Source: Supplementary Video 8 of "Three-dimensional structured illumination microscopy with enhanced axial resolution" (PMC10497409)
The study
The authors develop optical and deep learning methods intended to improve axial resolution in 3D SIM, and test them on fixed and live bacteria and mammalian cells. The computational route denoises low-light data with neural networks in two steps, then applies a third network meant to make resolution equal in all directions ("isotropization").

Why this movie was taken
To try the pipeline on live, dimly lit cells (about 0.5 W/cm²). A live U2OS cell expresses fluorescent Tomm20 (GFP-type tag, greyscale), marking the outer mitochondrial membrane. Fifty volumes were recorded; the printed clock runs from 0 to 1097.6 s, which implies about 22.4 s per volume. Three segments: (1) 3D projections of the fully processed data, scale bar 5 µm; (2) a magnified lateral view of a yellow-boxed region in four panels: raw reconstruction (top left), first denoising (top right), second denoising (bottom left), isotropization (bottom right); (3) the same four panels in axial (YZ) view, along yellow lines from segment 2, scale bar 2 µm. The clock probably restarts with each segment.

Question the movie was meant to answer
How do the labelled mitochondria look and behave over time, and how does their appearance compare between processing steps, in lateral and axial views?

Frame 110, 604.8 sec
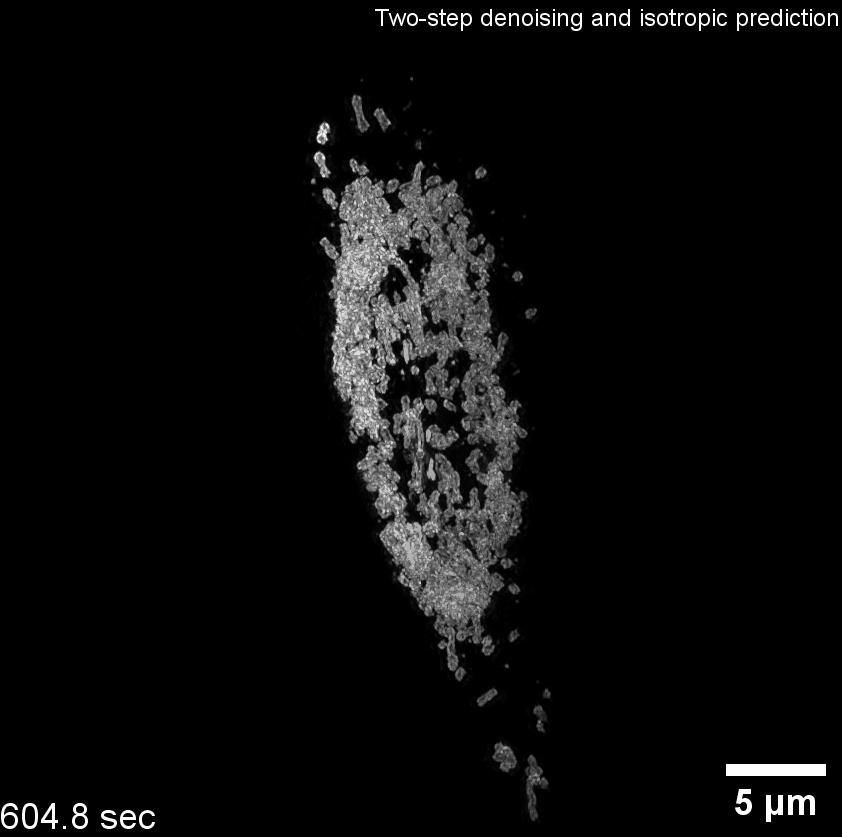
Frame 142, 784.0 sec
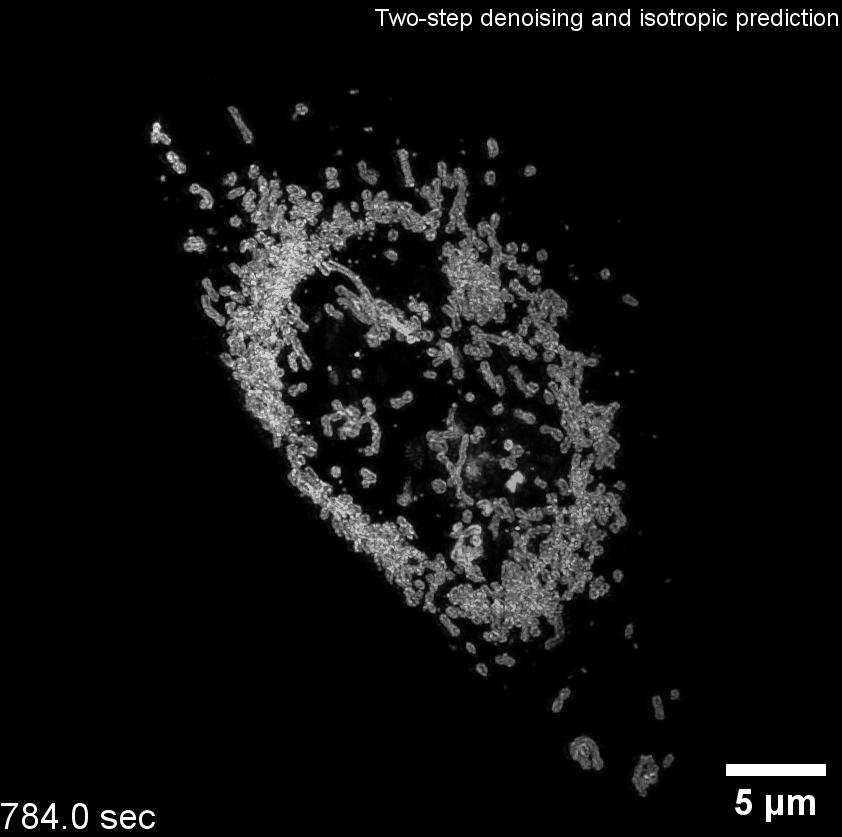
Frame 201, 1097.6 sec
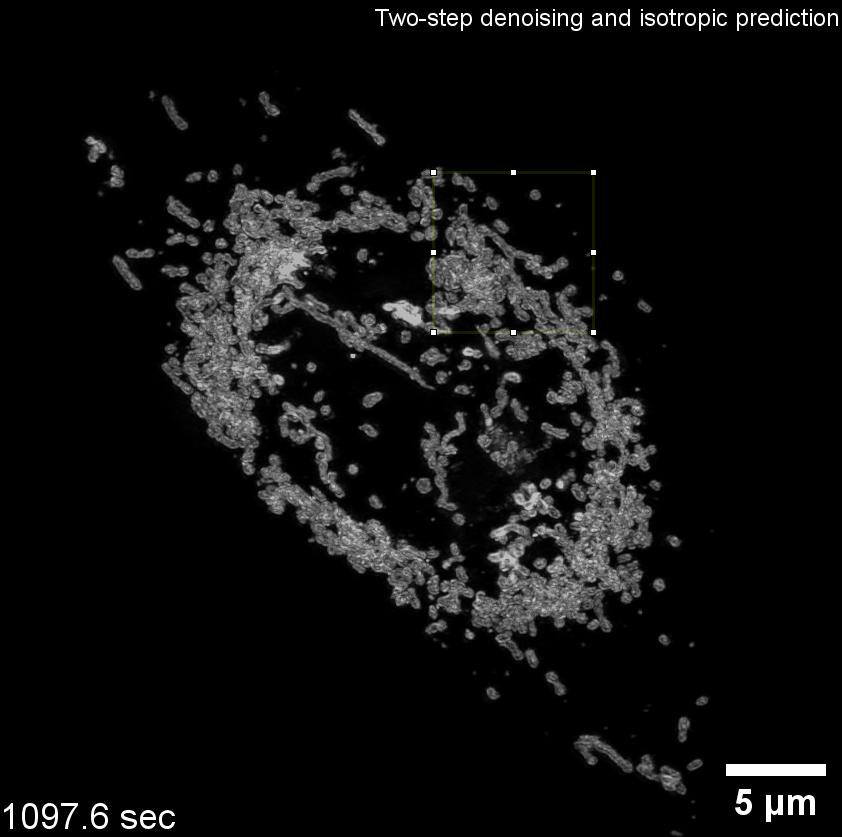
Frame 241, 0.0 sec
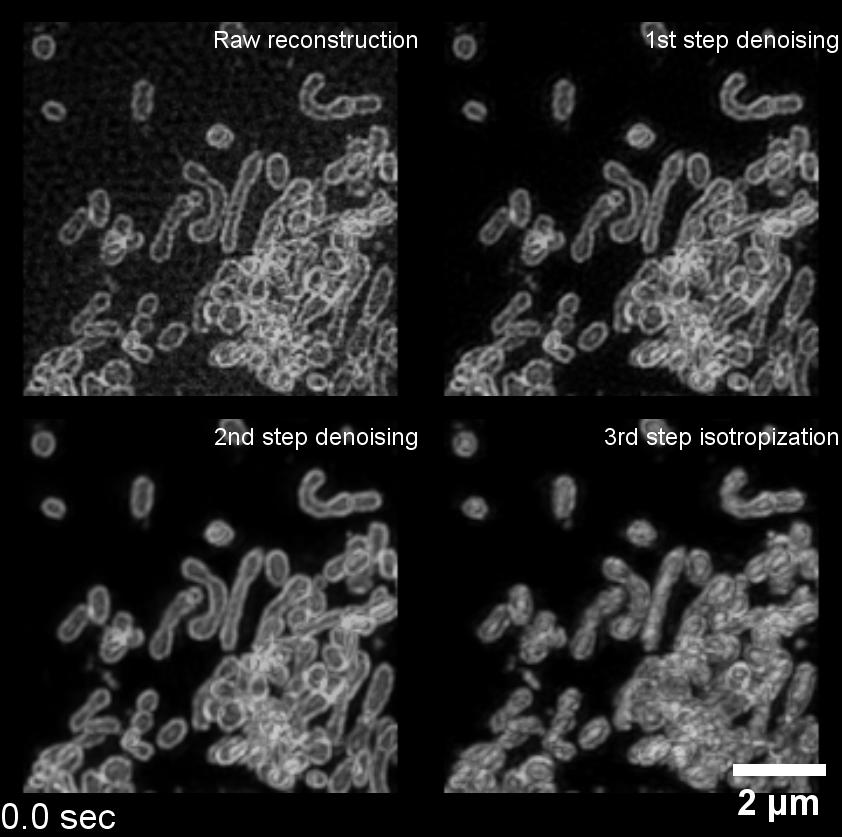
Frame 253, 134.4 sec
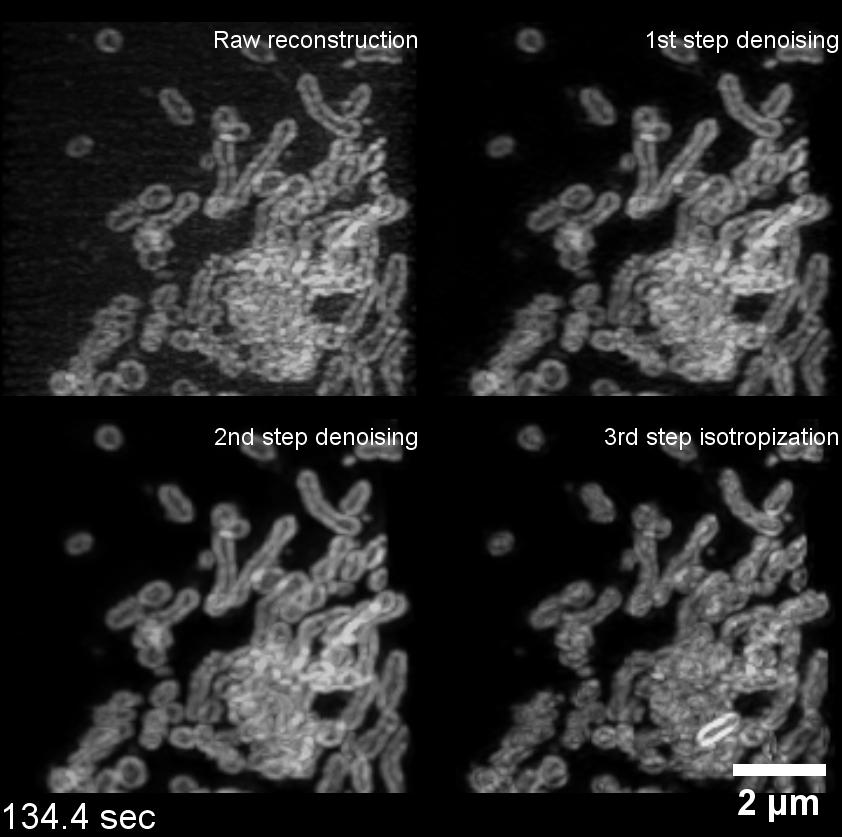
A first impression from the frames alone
Several very thin Tomm20-positive filaments appear in the same volume, including a curved one at the collar edge. Seen: at 985.6 s at least three mitochondria carry extensions much thinner than their bodies. These are a tapered tip on a branched mitochondrion, a tip leaving the tubule bundle, and a short curved filament at the collar's inner edge. The curved filament lies near a thin-ended body that was part of, or touched, the arm reaching the collar at 896 s. By 1052.8 s that arm looks continuous again. The notes cover the straight tips but not the curved filament. Known: KIF5B can pull thin tubules, and nanotunnel-like extensions can join separated mitochondria. Inference: facing thin ends could be a stretched bridge that thinned or broke and was restored, which would explain why the contact looked open and then closed. Several filaments at once may be a burst of pulling, or just good conditions for seeing thin membrane.

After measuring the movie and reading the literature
Mitochondria briefly push out hair-thin outer-membrane threads
In one live human cell, a curved outer-membrane thread appeared on a mitochondrion, lengthened by about 1 µm in 22 seconds and had gone 22 seconds later, which fits known mitochondrial tubulation better than a stretched bridge breaking and healing.

Three tests are missing: this site before isotropization, faster volumes, and motor or matrix labels. What follows rests on processed projections of 1 cell.

Most mitochondria here are short tubules whose outer membrane appears as two walls. A few carry a single line close to the resolution limit.

The clearest is the curved filament at the collar's inner edge. At 940.8 s nothing is there. At 963.2 s a thread slightly over 1 µm long leaves a collar mitochondrion. At 985.6 s it is 1.7-2.0 µm long, its tip having moved about 0.95 µm. At 1008.0 s it has gone. Its width, 150-163 nm, is an upper limit. It is seen in 8 of 8 views of two volumes. Length varies by about 0.3 µm between views of one volume. This is the only event whose growth and loss I measured. A straight tip on the branched mitochondrion lasts from 940.8 to 1008.0 s; other thin extensions appear at 829-874 and 918 s. Of 14 detector hits in 29 volumes, 7 are clear, all at 829-986 s. That hints at clustering, but the detector misses known cases and angle changes with time, so a burst is not established.

The reader suggested a bridge that stretched, broke and was restored. In its favour, a facing stub lies roughly in line, 0.64-0.73 µm away at 985.6 s. Against it, one volume earlier the ends were about 2.6 µm apart in projection: they approached. The filament's parent is a separate collar body, and the arm becomes continuous along another route. A link between volumes is not excluded, and depth is too coarse to show a shared plane.

Motion is a poor explanation: the one moving body I could compare makes a diffuse fan, though the single-volume rod at 918.4 s is less secure. Network invention is unlikely but untested, because the four-panel box lies elsewhere.

The best explanation is mitochondrial dynamic tubulation, about 75% likely. Protrusion and disappearance are seen; motor pulling and retraction are inferred. The nearest opened paper reports tubules of 80-350 nm with the same outer-membrane protein, driven by KIF5B. Elsewhere about a fifth of COS-7 tubules detach, and such fission is counted in U2OS. What remains new is only another example.

The source paper does not describe it in the passages read; Fig. 5 shows one earlier timepoint. The other mitochondria movies cannot test repetition.

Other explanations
1. Stretched bridge that thinned, broke and was restored (the reader's inference), about 7%. For: at 985.6 s the filament and stub are collinear, about 0.7 µm apart. Against: at 963.2 s the free tip was about 2.6 µm from the collar stub in projection (stub position read by eye; tip), so the ends came closer. The filament's parent is a separate collar body present from 851 s and not seen joined to the arm; the arm looks continuous at 1053-1075 s along another path. A brief link between volumes is not excluded.
2. Two tips searching for each other: compatible with tubulation, 8% as an added feature. 1 alignment in a crowded projection; depth resolution is about 1 µm, so a shared plane is not shown.
3. Motion streak of a small body, about 5%. 1 moving body elsewhere (1008 s) gives a diffuse fan, not a sharp line seen in two volumes. The rod at 918.4 s, in one volume only, is less secure on this point.
4. Made or sharpened by the networks, about 5%. Coherent change over volumes speaks against it, but no thin filament was available in the four-panel box as a control.
5. A coordinated burst of pulling: not established. All 7 clear detections fall at 829-986 s, which is suggestive, but the detector misses cases and viewing angle changes with time.
The remaining 8% is left for other causes, such as non-mitochondrial labelled membrane.

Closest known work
Nearest: PMC7478960 (opened, passages read): Tom20-GFP dynamic tubules 80-350 nm wide, KIF5B-driven, extending and retracting. Same: outer-membrane protein, width, extension and loss. Differs: COS-7 cells, GI-SIM, nucleoids followed too. Left as new here: only another example, in a U2OS cell.
PMC10998583 (opened, passages read): thin tail-like tubules that retract or detach; fission counted in U2OS. Same: body-and-tail shape, outer-membrane label. Differs: force and DRP1 tests; protein label is Omp25.
PMC10215794 (review, opened, passages read): extension and retraction of organelle tubules about 80-200 nm wide, including mitochondria.
PMC6513570 (not opened; abstract only): free-ended and connecting nanotunnels in muscle by electron microscopy.

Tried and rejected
Depth from the shift across the four rotated views: estimates were about -2.0 µm (filament) and -1.5 µm (facing tip), but shifts come in roughly 1 px steps (about 1 µm), so the tips may or may not share a plane; it shows only that the bright round bodies lie on the other side of the cell.
Thin-structure counts to test for a burst: 14 hits, 7 clear, with known misses, and angle confounded with time.
Thin filaments before isotropization: the four-panel box covers another part of the cell, and no clear match was found in it.
Width of the branched tip at 1008 s (75 nm) discarded because the line missed the tip.

